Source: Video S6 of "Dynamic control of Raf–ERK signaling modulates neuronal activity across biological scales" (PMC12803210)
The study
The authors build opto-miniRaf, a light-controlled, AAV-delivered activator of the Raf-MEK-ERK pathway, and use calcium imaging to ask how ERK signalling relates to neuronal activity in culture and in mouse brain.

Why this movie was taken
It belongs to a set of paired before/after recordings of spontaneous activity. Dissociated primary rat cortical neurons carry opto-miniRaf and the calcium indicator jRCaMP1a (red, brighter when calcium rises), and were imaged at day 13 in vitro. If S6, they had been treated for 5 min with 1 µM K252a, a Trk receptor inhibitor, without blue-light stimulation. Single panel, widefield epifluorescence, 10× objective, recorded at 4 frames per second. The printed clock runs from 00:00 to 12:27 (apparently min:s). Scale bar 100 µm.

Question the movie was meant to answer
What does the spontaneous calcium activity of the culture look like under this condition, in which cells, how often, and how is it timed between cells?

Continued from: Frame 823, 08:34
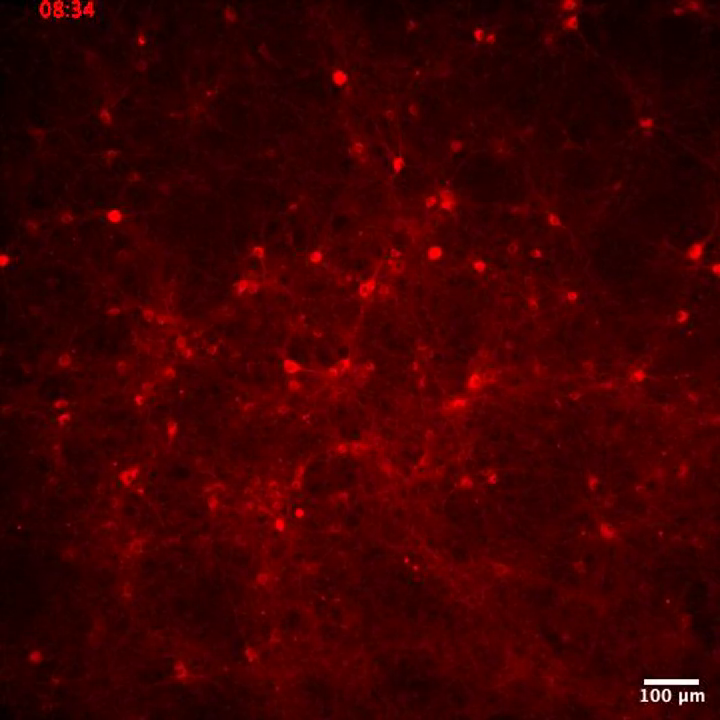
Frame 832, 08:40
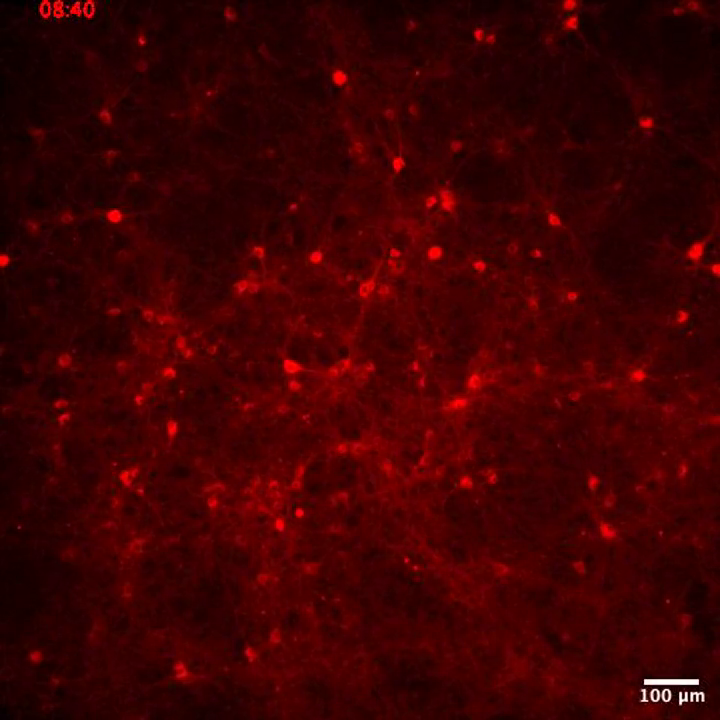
The network fires another shared burst, with both its onset and its decay in view, 36 seconds after the one at 08:00. Neurons sit near baseline at 08:34 and 08:35. By 08:36 jRCaMP1a has risen about 11% in the neurite mesh and clearly in nearly nine of ten somata, including the central clump, the paired somata above the central gap and the clusters to the left and lower left. The mesh holds that level for about a second, then falls to about 4% by 08:39 and close to baseline by 08:40. A rise within about a second and a fall over about four fit synchronous calcium entry followed by pumping and exchange.

Recovery is uneven. At 08:40 the spindle-shaped soma left of centre still carries nearly all of its 29% rise, the elongated soma right of the clump most of its 19% and the cell below the clump about half, while the right-hand paired soma is already down. Cells that hold their signal this long probably go on spiking after the mesh quietens or clear calcium more slowly; the indicator alone cannot tell which.

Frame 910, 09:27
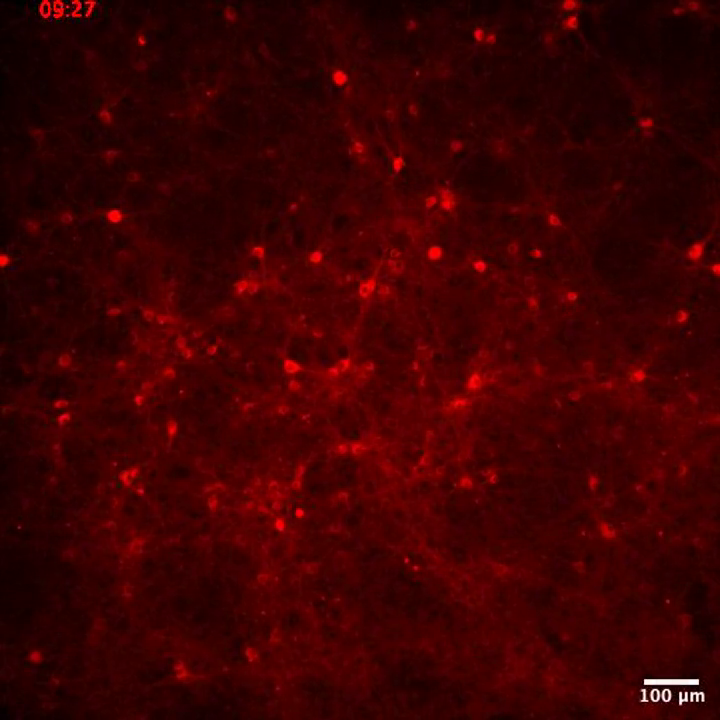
The network recovers from the 08:36 burst and fires no further strong burst to 09:27. The neurons that were still raised at 08:40 now return towards baseline: the elongated soma right of the central clump and the small soma right of and below the centre within about ten seconds of the burst, the spindle-shaped soma left of centre over ten seconds or more. This supports the idea that they clear calcium more slowly, probably after a larger load or a few extra spikes once the mesh had quietened.

Other neurons fire alone in the pause. The right-hand paired soma above the central gap is raised repeatedly between 08:45 and 09:08, by up to about a third, and the right end of the central clump joins at 08:57. At 09:11 a faint soma near the upper edge brightens by about half, and another above and right of the centre by about a fifth, both fading over several seconds with the mesh at baseline. Their coincidence could reflect a shared input or chance.

Several neurons therefore remain excitable and active without igniting the recurrent network.

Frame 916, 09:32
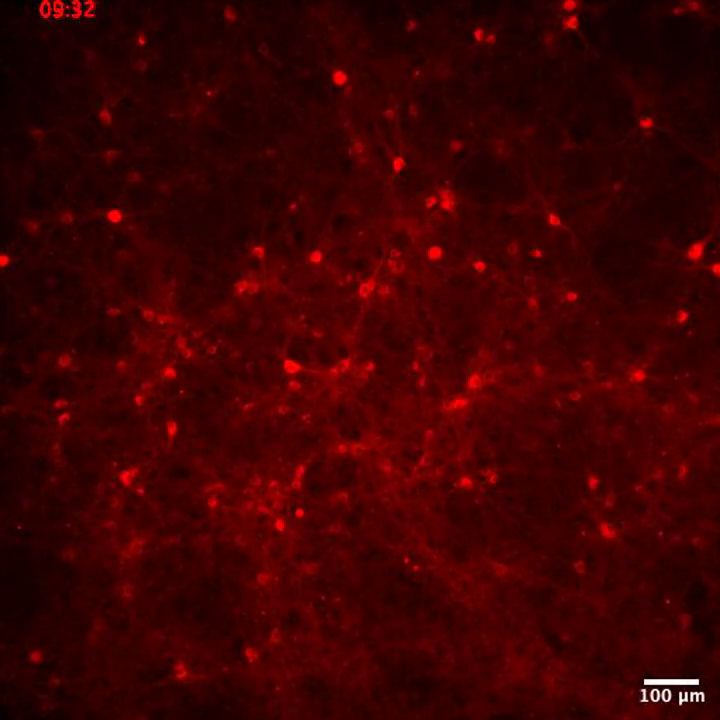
The network fires another shared burst, about 54 seconds after the one at 08:36. Most neurons are still at baseline at 09:29, though the right-hand paired soma above the central gap is already active on its own. By 09:30 jRCaMP1a has risen together in over 90% of somata, including the central clump, both paired somata and the clusters to the left and lower left, and by about 11% in the mesh. Recurrent excitation probably recruited them all within about a second, too fast to show where it began. The mesh falls by half by 09:31 and is near baseline by 09:32.

Some neurons again clear calcium later than the mesh: at 09:32 the elongated soma right of the central clump, the right end of the clump and the small soma right of and below the centre still hold about half of their rise. Their repeated lag suggests a lasting cell property, such as larger calcium entry, slower extrusion or continued spiking.

The right-hand paired soma, in contrast, drops to baseline by 09:32 and loses its earlier independent activity too, as if the burst had reset it, perhaps through inhibition or spike-triggered potassium currents.

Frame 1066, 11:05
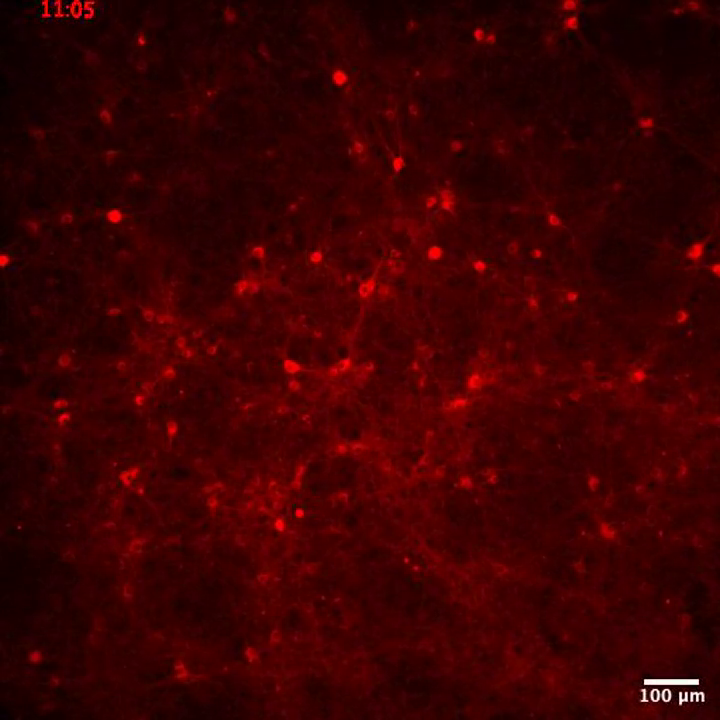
After a pause the network enters a run of shared bursts. A weak event at 09:40 is followed by half a minute in which only the right-hand paired soma fires now and then. A weak shared rise comes at 10:14, then strong bursts at 10:16, 10:29, 10:39 and 10:52, with a weaker one near 10:43. The signal at 10:19 is thus the tail of the 10:16 burst. Each strong burst raises the mesh by about 9 to 15% within about a second and recruits some 70 to 90% of somata; the network is quiet again by 11:05.

The spacing of about 10 to 14 seconds within the run is much shorter than the 46 seconds before it. In these middle bursts fewer somata rise clearly, while the right end of the central clump gains nearly 40% each time, so a core of neurons is recruited reliably and others drop in and out. Incomplete recovery of synapses or slow potassium currents between closely spaced bursts could thin recruitment in this way.

The last burst of the run is again broad and strong, so the network is not simply running down. A rise in background excitation probably brings it to threshold more often.

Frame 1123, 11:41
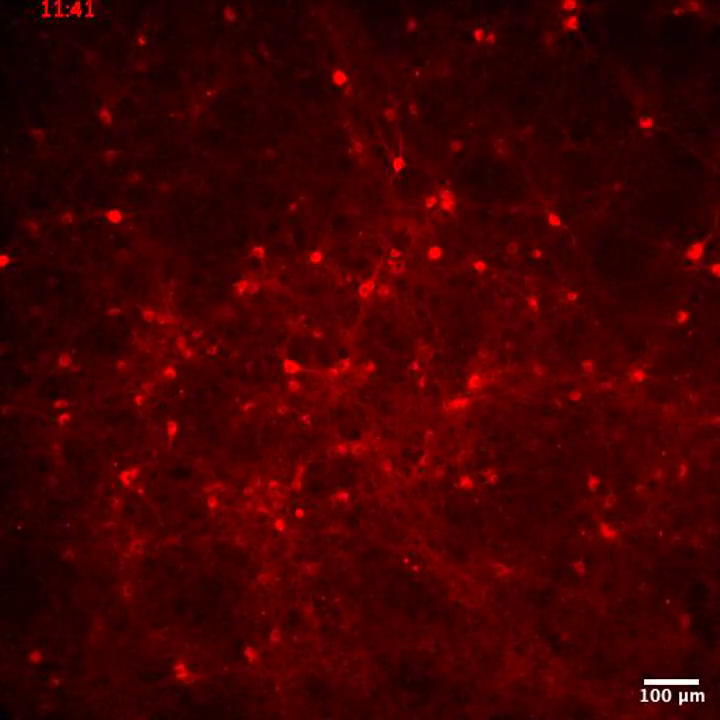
The run of shared bursts continues, with strong ones at 11:06, 11:21 and 11:40 and a weak one at 11:16. At 11:06 jRCaMP1a rises about 16% in the mesh and clearly in nearly every soma; at 11:21 the rise is about 12%, and at 11:40 about 15%. Each recruits nearly nine in ten somata or more within about a second. By 11:41 the mesh has already lost over a third of its gain, while the right end of the central clump, the spindle-shaped soma and the lower-left cluster stay at or near their peak. The modest mesh signal at 11:41 is therefore early decay, and recruitment was broad.

Intervals of about 14, 15 and 19 seconds follow the similar spacing after 10:16. The network may have settled into a state in which recovery over ten seconds or so is soon followed by ignition, because background excitation is high.

At 11:30, between bursts, the left-hand paired soma above the central gap brightens by about a quarter while the mesh stays quiet, so single neurons still fire outside the shared events.

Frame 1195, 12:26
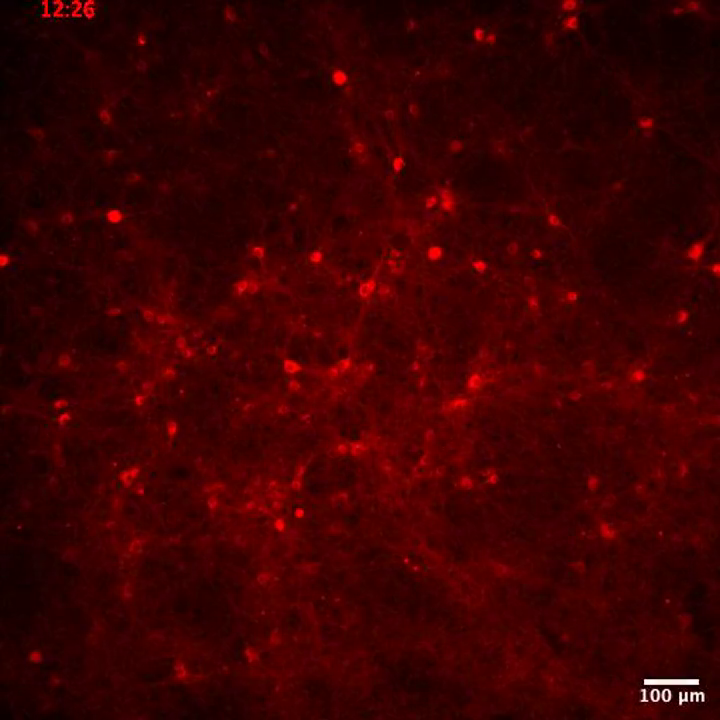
The 11:40 burst decays more slowly than usual. The mesh is still 6% above baseline at 11:44 and reaches it at about 11:46, and the right end of the central clump, the spindle-shaped soma and the small soma right of and below the centre hold nearly their full jRCaMP1a rise until 11:44. In the bursts at 08:00 and 09:30 the mesh had cleared within about three seconds. Neurons were probably still firing for several seconds here, since pumps and exchangers had cleared calcium faster before.

A weaker shared event follows at 11:56: the mesh rises about 8% almost everywhere and over four in five somata take part, fading in two to three seconds. Smaller ripples pass near 12:15 and 12:18, when the right-hand paired soma is again repeatedly active on its own. It is raised once more at 12:26, with the mesh still at baseline.

The strong bursts spaced 10 to 20 seconds apart since 10:16 thus give way to weaker events. The long burst at 11:40 may have left deeper synaptic depression or stronger potassium currents behind it, so that the following events stay partial.

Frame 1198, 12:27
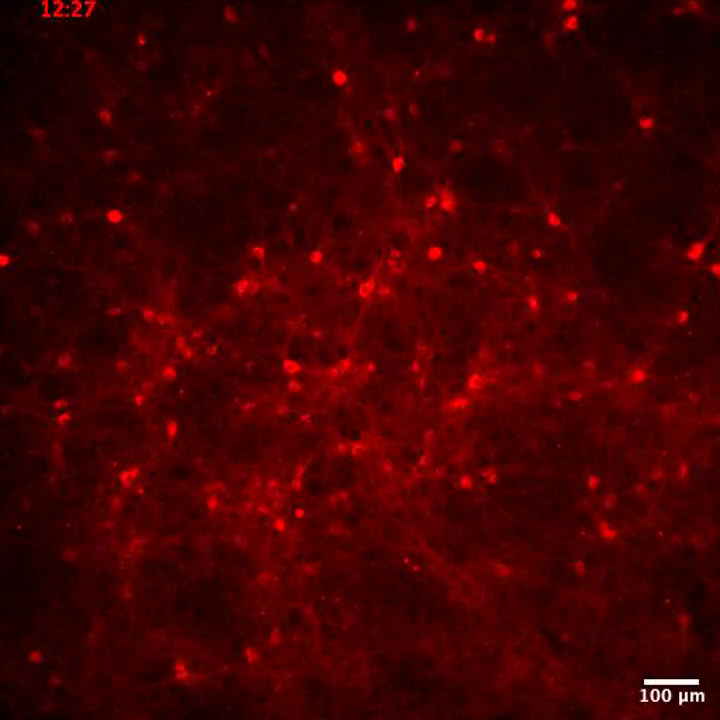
The network fires another shared burst just as the recording ends. In about a second jRCaMP1a rises about 11% across the neurite mesh and clearly in about three quarters of the somata: the right end of the central clump and the small soma right of and below the centre by over a third, the cell just below the clump's left end and the spindle-shaped soma by about a fifth, and the elongated soma by somewhat less. Dark, rounded gaps stand out against the mesh, probably cell bodies with little indicator surrounded by calcium-loaded neurites. This speed and breadth again fit recurrent excitation.

The right-hand paired soma above the central gap was already active at 12:26 and rises only a little further, while its left neighbour barely takes part. As it so often fires without a burst, its early activity here does not show that it triggers the network. Little of the decay is recorded, so the duration is unknown.

The burst follows the strong one at 11:40 by about 47 seconds, with only weaker shared events between. As a baseline recording, the movie ends with coordinated but irregular firing.

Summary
Dissociated cortical neurons here form a recurrent network that rests at low calcium and ignites as a whole every few seconds to two minutes. The field matches Movie S8, so this is most likely Movie S7, the baseline before K252a and blue light. Sampled about every 1.25 seconds by the printed clock, it contains 23 strong shared bursts: 00:18, 00:22, 01:09, 01:34, 02:11, 03:15, 03:38, 04:15, 04:21, 04:30, 05:39, 06:04, 08:00, 08:36, 09:30, 10:16, 10:29, 10:39, 10:52, 11:06, 11:21, 11:40 and 12:27. Recording probably opened in the tail of another. In each strong burst jRCaMP1a rises about 10 to 20% across the mesh within about a second and in most somata; the mesh typically clears in 2 to 4 seconds and some somata in 5 to 10. Recurrent excitation probably drives the calcium entry; pumps and exchangers clear it while depression and slow potassium currents delay re-ignition. Weaker events, such as 05:20, 05:34 and 11:56, recruit fewer cells or smaller rises. A slow overall dimming of about 12% fits bleaching.

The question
The movie answers it well for this culture. Activity is dominated by synchronous bursts, about 1.8 strong ones a minute, with intervals from 5 to 116 seconds (median about 25). They are irregular: three come within 15 seconds at 04:15 to 04:30, two in the 2.5 minutes after 05:00, and eight in the last 2.2 minutes. A typical strong burst clearly raises 70 to 95% of somata. Independent firing also exists, most plainly in the right-hand paired soma above the central gap. The order of recruitment within a burst is faster than the sampling. At a nominal 4 frames per second, 1,200 frames would last 5 minutes, not 12.5; if the clock is wrong, every interval is 2.5 times shorter. In the same cells after K252a with blue light (S8), broad events are about as common and are concentrated early, but that image is blurrier and it is one culture, so no drug or light effect follows.

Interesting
1. The spindle-shaped soma left of centre, the elongated soma right of the central clump and a small soma right of and below the centre stay raised for several seconds after the mesh clears, burst after burst. They may take in more calcium, extrude it slowly or keep spiking. Confidence is high for the lag and low for its cause. Patch recording during imaging would separate these.

2. The right-hand paired soma is raised in about a fifth of the quiet samples, often alone and sometimes with the right end of the central clump, yet most such activity ignites nothing. It may be an intrinsically active cell or have a private input. Confidence is moderate. Stimulating it alone would test whether it can ever start a burst.

3. Burst spacing shortens to 10 to 19 seconds from 10:16 to 11:40, after pauses of up to 116 seconds. The network may be drifting towards easier ignition, or bursts may simply cluster, as they do at 04:15. No drug is present to explain it. Confidence is low; longer untreated recordings would show whether it is a trend.

4. The compact, intense somata look flat because they are clipped at the top of the display range. Whether they fire is unknown from this movie; unsaturated raw traces would tell.

